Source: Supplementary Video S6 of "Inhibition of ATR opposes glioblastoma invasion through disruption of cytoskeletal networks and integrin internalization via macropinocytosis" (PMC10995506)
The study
The authors use patient-derived human glioblastoma cells, in culture and in mouse brain, to test what the kinase ATR does in cell movement, uptake of material and the cytoskeleton, using ATR inhibitors.

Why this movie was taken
It illustrates the automated tracking of microtubule growth. G7 glioblastoma cells transiently express EB1-GFP; EB1 binds the growing plus ends of microtubules. In the experiment cells received DMSO, an ATR inhibitor (VE822 or Bayer 1895344) or an MRCK inhibitor for 16 h; which of these is shown is not stated. Images were taken on a Zeiss Elyra 7 (SIM processed, stated interval 2 s) and foci were tracked in XYZ in Imaris. The single panel is an Imaris view on black: white dots are probably detected foci and coloured lines their tracks, with a colour bar labelled Time. The large yellow sphere is not explained. Scale bar 10 µm; the printed clock runs from 0 to about 65 s.

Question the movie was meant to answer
Where are EB1-GFP foci in the cell, and how do they move over time?

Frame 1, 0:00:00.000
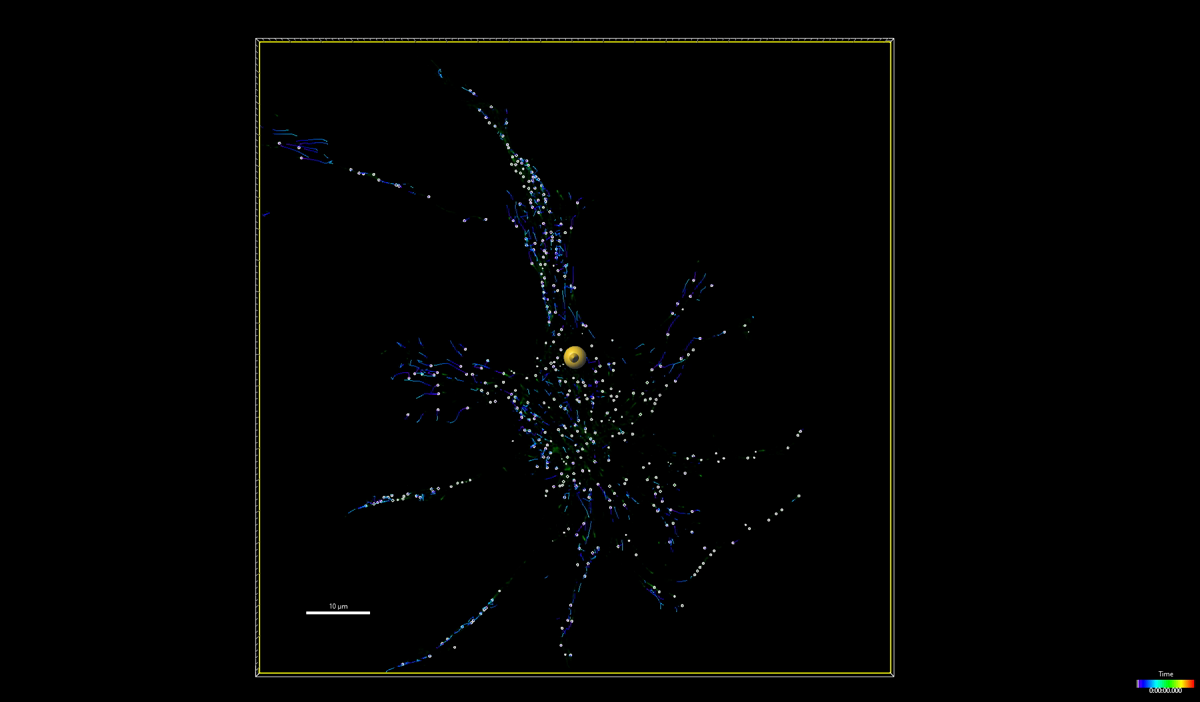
This glioblastoma cell is building its microtubule network, and EB1-GFP reports where that network is growing. EB1 recognises the nucleotide-dependent, GTP-like cap of freshly added tubulin, so it forms a comet at a growing plus end and is lost when growth pauses or the end shrinks. Each focus is therefore probably one elongating microtubule, and stable or shrinking polymer goes unseen. Growing ends explore the cytoplasm, lay tracks for kinesin and dynein cargo and help to support long protrusions. The experiment asks whether inhibiting ATR, best known as a DNA-damage kinase, alters this growth; the treatment of this cell is not stated.

At clock zero, growth is already under way throughout the cell. Foci crowd the central body and a thick process, and extend nearly in single file along thin processes tens of micrometres long. Tracks run lengthwise in the narrow processes, as expected of microtubules confined in a bundle, but splay where one process broadens into a fan. Those paths are drawn in full from the start and coded by time, so the longer ones already show direction: outward in the left-hand fan, but toward this cell in the remote upper-left fan, which may therefore belong to a neighbour. The large sphere is unexplained; EB1-GFP is densest well away from it, so it probably does not mark the centrosome.

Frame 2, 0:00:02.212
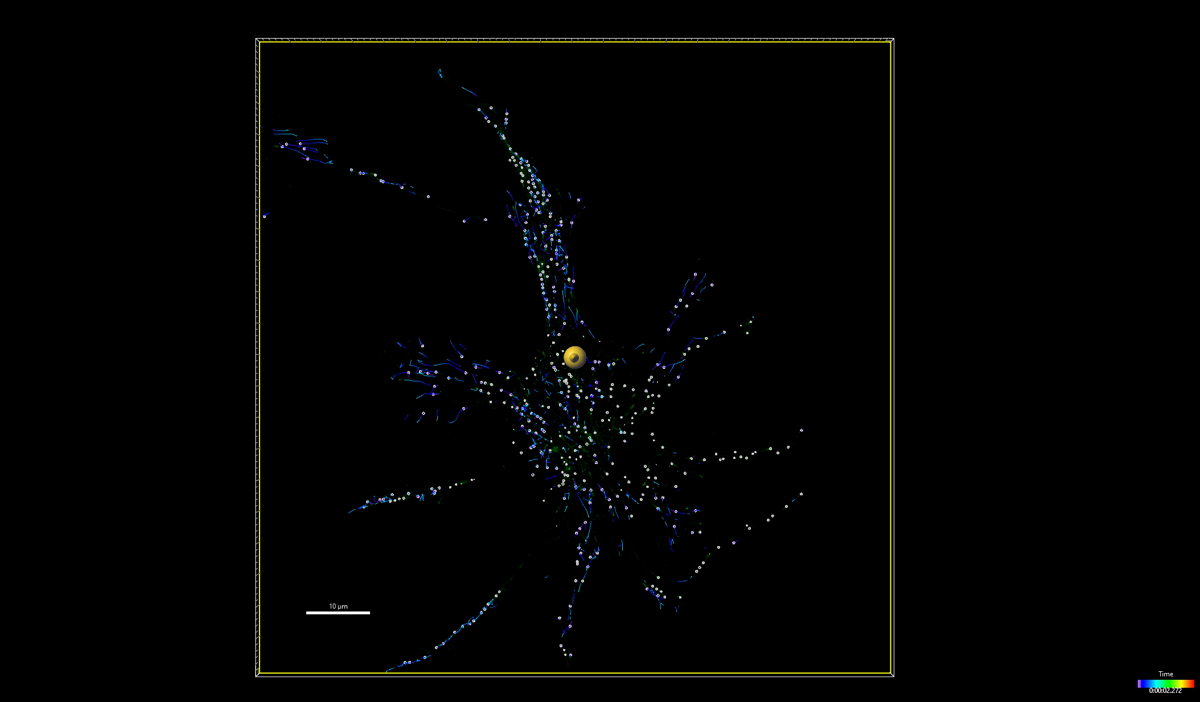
Microtubule plus ends in several protrusions are growing outward, away from the cell body. Over this step of just over 2 s, most EB1 foci in the upper arm of the fork-like pair of protrusions, on the side opposite the left-hand fan, advance toward the tip by about 0.6–1.2 µm, and several in the fan by about 0.5–1 µm. That is roughly 0.2–0.5 µm/s, a usual comet speed in other mammalian cells (about 0.33 µm/s for EB3 in HT-1080 cells, PMC8606533), although one interval gives only a rough rate. The two arms of the fork are probably separate neighbouring protrusions rather than branches of one: in the untracked recording of the same cell (Supplementary Video S5), a flared process and a thin, knob-ended process rise side by side from the body.

Other foci barely move, including some near the ends of thin processes. They may be paused ends that still hold EB1, slow growth, or non-comet spots. The two foci nearest the tip of the thick process are gone, while others appear elsewhere; catastrophe and new growth could explain this, but so could missed detections. In the crowded cell body, neighbouring foci are too close to match confidently from this single step.

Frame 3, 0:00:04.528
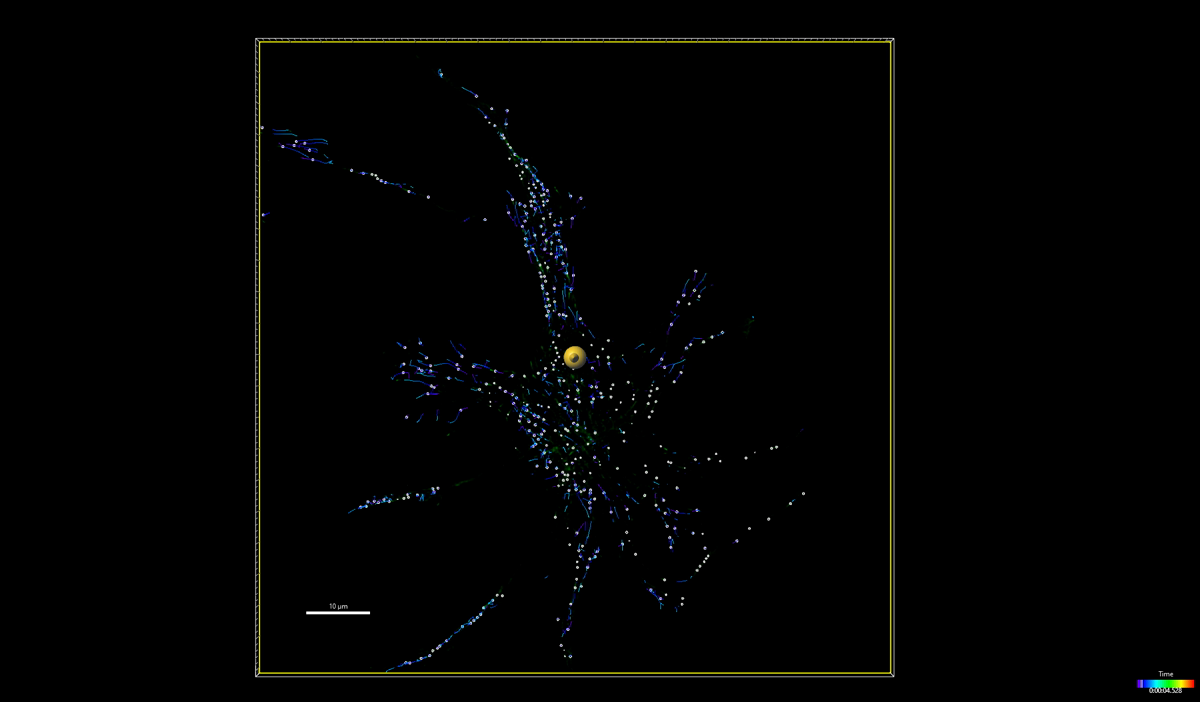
Microtubules keep growing toward the tips of the protrusions, so the outward polarity holds for a second interval. In the fork's upper arm, EB1 foci advance together by about 0.5–0.9 µm, or roughly 0.2–0.4 µm/s, as expected if these microtubules run plus-end-out. The left-hand fan is more mixed: one lower focus moves outward while another hardly shifts.

Marked EB1 foci also come and go within seconds. The two long processes below the fork lose about a third of theirs, but in the untracked recording of the same cell the diffuse EB1-GFP along those processes dims by about a quarter at the same moment, while the thick process does not. A focus or imaging fluctuation is therefore likelier there than mass catastrophe. Two foci are again marked near the end of the thick process, where two had disappeared, showing that growing ends can reach or restart there, unless detection simply lapsed. Foci vanish from the inner part of the lower-left process and from the far tip of the fork's lower arm, where faint EB1-GFP remains, so these losses too may be ends dimming below the detection threshold. Growth direction within the crowded body cannot be read from the markers over this step.

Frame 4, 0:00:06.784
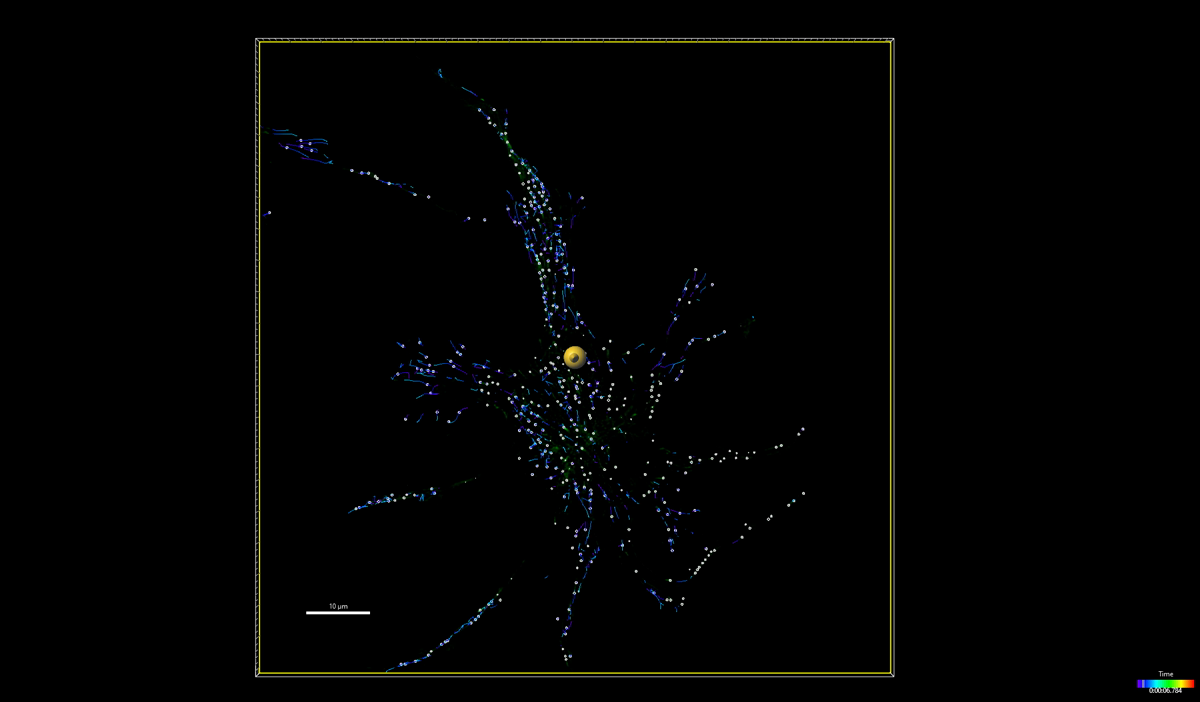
Growing microtubules still advance toward the tips in both the fork and the left-hand fan, so plus-end-out growth there now spans three intervals. Speeds differ between neighbours: in the fork's upper arm, two EB1 foci move about 1 µm (nearly 0.5 µm/s), one moves about half that, and the focus nearest the tip barely shifts. Ends probably slow near the cell edge, where other cells' microtubules often meet resistance or pause, but one tip focus is weak evidence.

EB1 foci double in number along the two long processes below the fork, and some become detectable at the upper one's far end, several micrometres beyond its previous outermost focus. That is too far for one end to have grown at these speeds. Diffuse EB1-GFP along these processes brightens at the same moment in the untracked recording of the same cell, so most of these ends were probably there already and have come back above the detection threshold. The thick process's tip loses its foci again, which fits intermittent detection or short growth episodes.

In the body, faint EB1-GFP is concentrated well away from the sphere, toward the lower middle.

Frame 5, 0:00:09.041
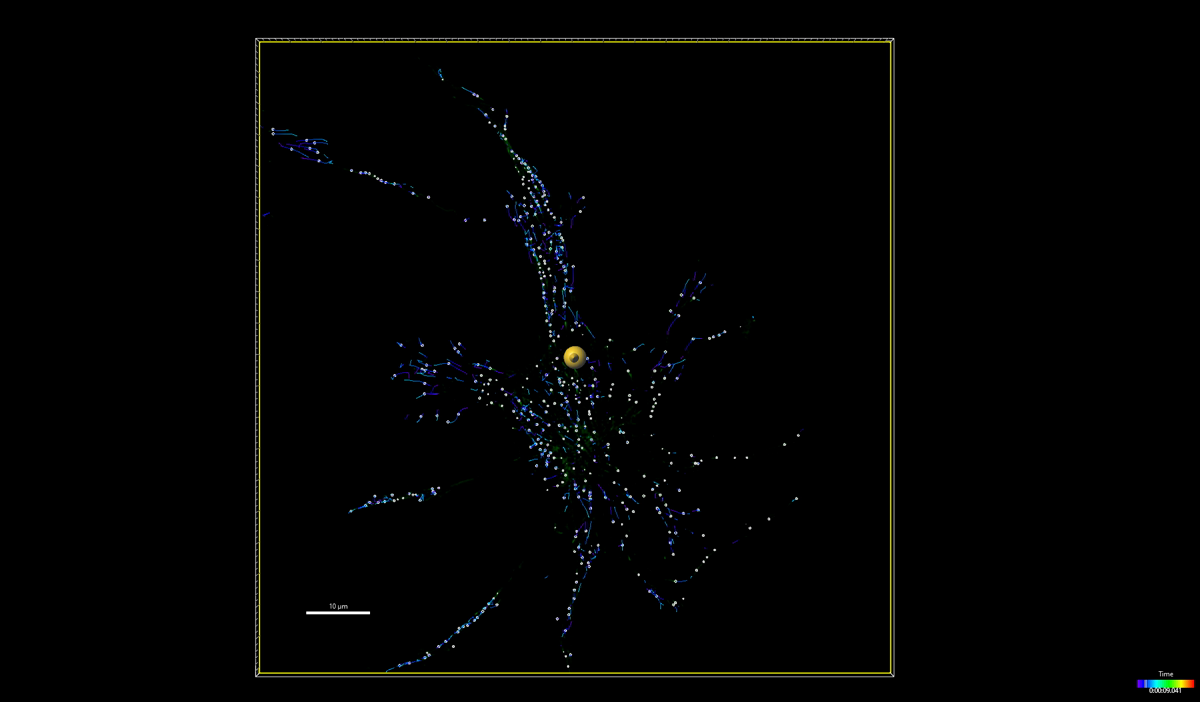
Growing microtubules in the fork's upper arm keep advancing toward the tip. Three neighbouring EB1 foci gain about 0.7–1 µm (roughly 0.3–0.45 µm/s), while the outermost foci vanish, as expected if ends stop growing near the edge, although missed detection remains possible.

Orientation is opposite in the remote upper-left fan, where about five foci step toward the main cell by roughly 0.6–1.3 µm and two more appear at its far margin. Their agreement suggests a neighbouring cell's plus-end-out process rather than a mixed-polarity bundle.

The two long processes below the fork lose more than half of their marked foci within one interval. Their diffuse EB1-GFP dims by about 15% at the same time in the untracked recording of the same cell, as it did when foci were last lost there. The loss therefore probably reflects a focus or imaging fluctuation and does not indicate depolymerisation. At the thick process's tip, foci return after alternating present and absent in every frame so far, which now favours intermittent detection over short growth episodes.

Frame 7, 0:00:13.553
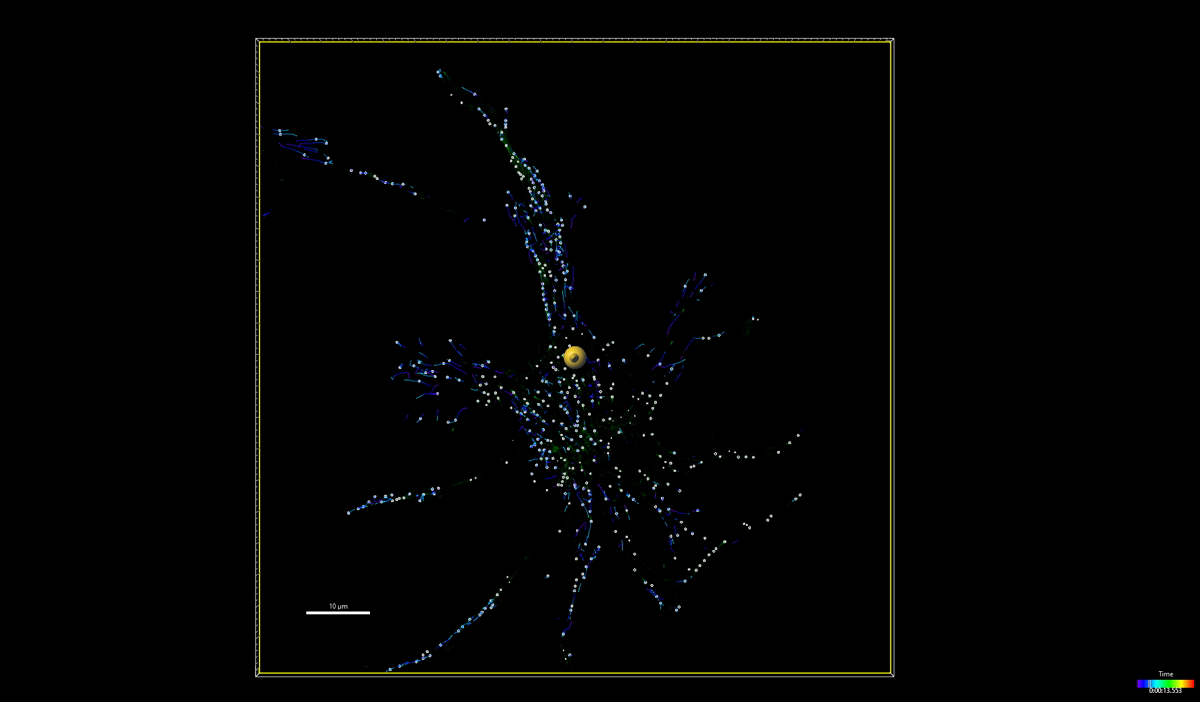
Microtubules in the remote upper-left fan are growing toward the main cell, which strengthens my earlier guess. Six EB1 foci, including the two that appeared at its far margin, shift inward by about 1–2 µm in 4.5 s (roughly 0.25–0.4 µm/s). Such uniform direction makes a mixed-polarity bundle less likely and probably marks a neighbouring cell's plus-end-out process, though that cell's body is out of view.

In the fork's upper arm, three foci advance about 1.5 µm outward, so growth stays near 0.35 µm/s. The arm's base empties behind them. No comet is visible there in the untracked recording of the same cell either, so this is a real gap, and ends may enter in bursts.

The two long processes below the fork recover many foci, and two reappear at the tip of the fork's lower arm, mostly without drawn tracks. The diffuse EB1-GFP of the long processes brightens by about a quarter in the same interval, so recovery of imaging conditions, not rapid regrowth, is the likeliest cause there. Direction in the crowded body cannot be read from the markers alone.

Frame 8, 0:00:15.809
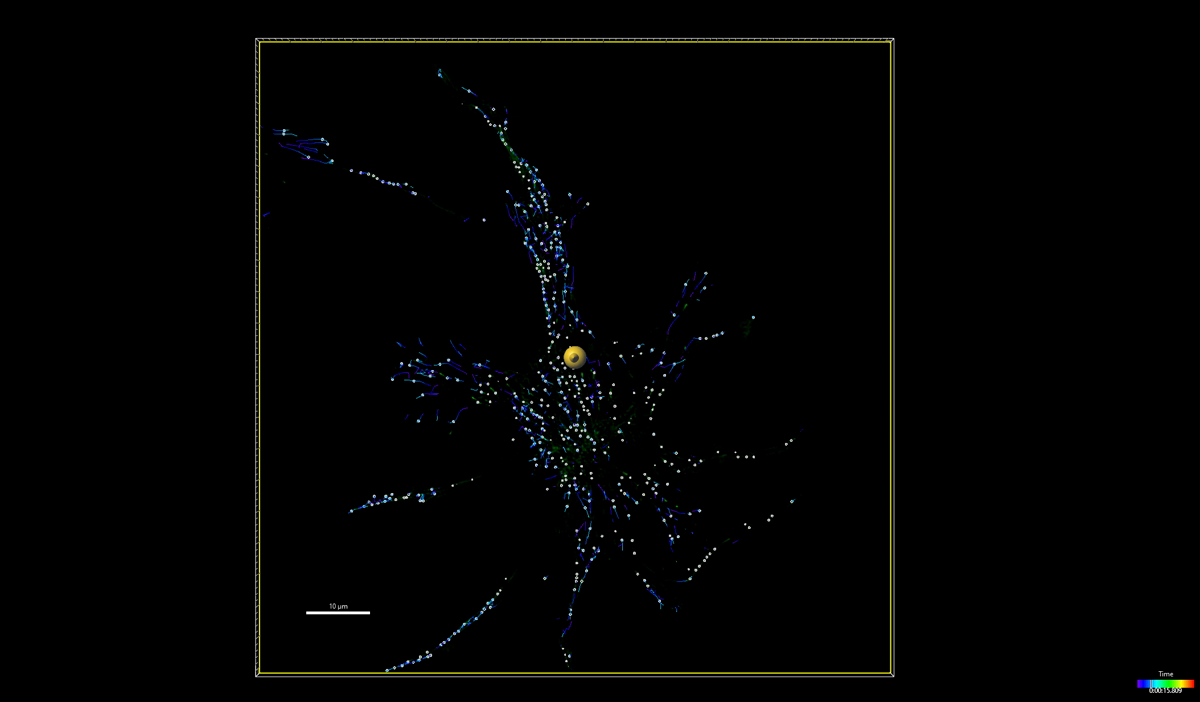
Microtubule growth in the forked process is slowing near the edge while new growing ends appear behind. In its upper branch, the outermost EB1 focus hardly shifts and the two behind gain only about 0.3–0.6 µm (roughly 0.15–0.25 µm/s, down from 0.35). This strengthens the idea that ends meet resistance or pause at the margin, although one interval is noisy. Foci now mark the fork's base, and one sits partway up the branch that had emptied. That favours ends entering in bursts, though dim ends crossing the detection threshold could look the same.

In the left-hand fan, several foci still creep outward, but two at its upper margin vanish, perhaps as growth there ends. Outermost foci also go from both long processes below the fork, where flicker is already known.

In the remote upper-left fan, four foci continue toward the main cell at about 0.3–0.4 µm/s, so its uniform polarity holds.

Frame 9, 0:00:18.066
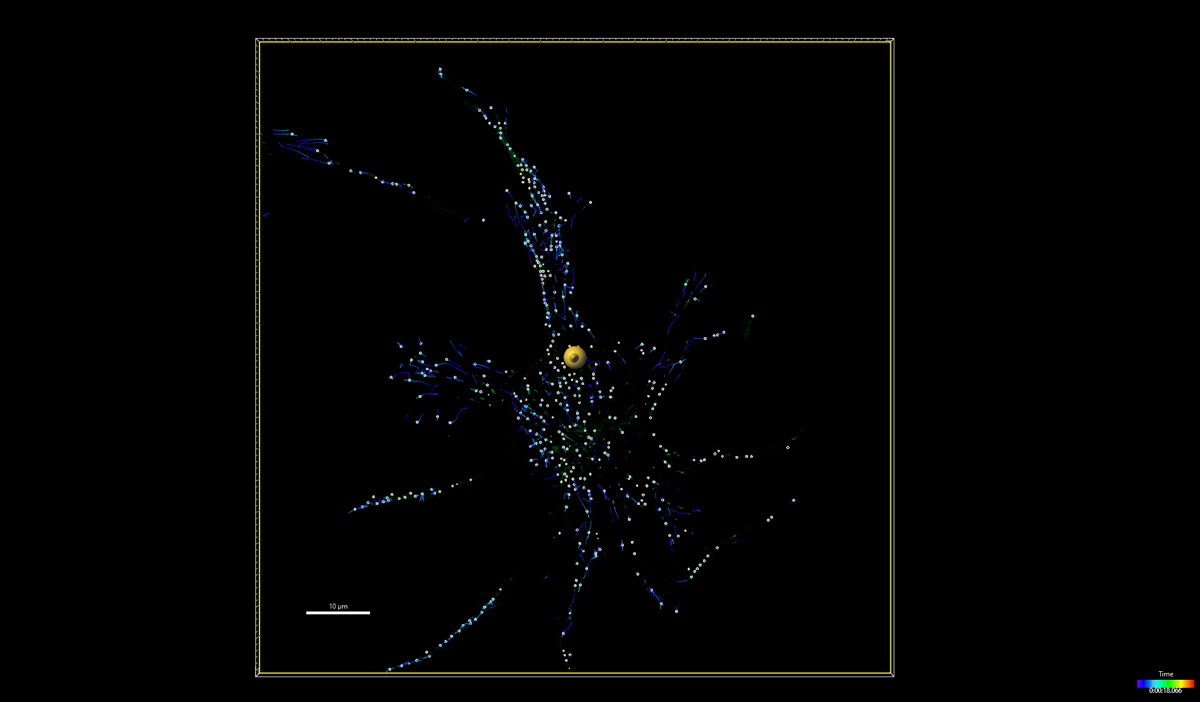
Growth has nearly stalled at the end of the fork's upper arm, while microtubules further back keep elongating. Its outermost EB1 focus is gone and the two behind it move less than about 0.4 µm, continuing the slowing seen last time, as expected if ends pause or undergo catastrophe at the margin. In the fork's lower arm, one or two inner ends appear to advance by about 0.8–1.2 µm (0.35–0.5 µm/s), while foci nearer its tip barely move. The slowdown therefore seems to belong to the outer ends of the protrusions, though matching is uncertain and speeds over one interval scatter widely.

In the left-hand fan, most followable ends creep outward by no more than about 0.4 µm. Foci are again marked on existing tracks at its upper margin, so my suggestion that growth had ended there now looks wrong; a detection lapse is likelier. Where the body meets the lower processes, marked foci thin out but EB1-GFP streaks remain, so the marks undercount growing ends.

In the remote upper-left fan, one end clearly continues toward the main cell, but others vanish or barely shift, adding little to the polarity argument.

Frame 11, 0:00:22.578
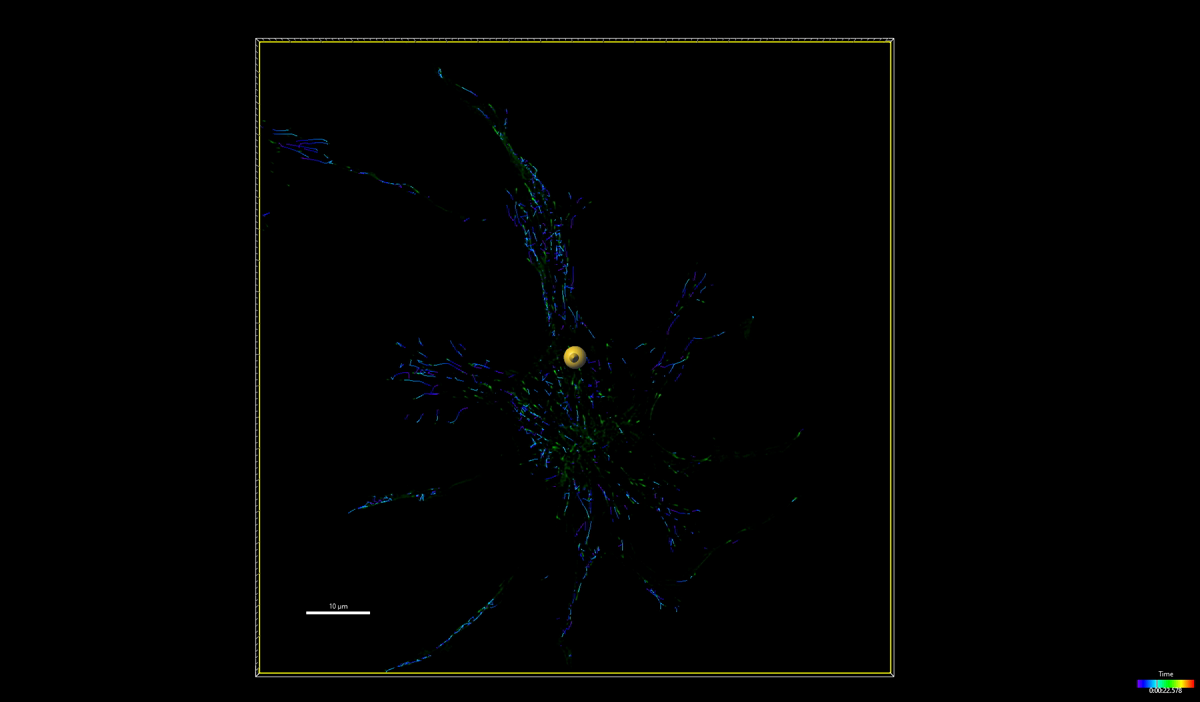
Microtubules are growing outward throughout the cell from a dense region in the lower middle of the body: EB1-GFP persists as short streaks in the body, the thick process and the long thin processes, although every focus marker has gone at once. That loss is a display change, not EB1 leaving microtubules or a mass catastrophe.

The exposed comets make the body easier to read. They are densest roughly 13 µm from the sphere, and around this region many appear elongated and splayed outward. In the untracked recording of the same cell, where comets in the body can be followed over this interval, about nine in ten located 5–15 µm from the dense region move away from it, at a median of about 0.3 µm/s. That is a radial array of plus ends. Two persistently bright EB1 spots about 5 µm apart lie in the dense region, next to the dark oval of the nucleus, so a centrosome is its probable source, with the Golgi as an alternative; neither is labelled. The sphere lies over the opposite rim of the nucleus.

EB1-GFP also remains near the tips of both long processes below the fork, and in a short segment beside the fork where marking had been patchy. This supports my view that many apparent losses at tips were detection lapses.

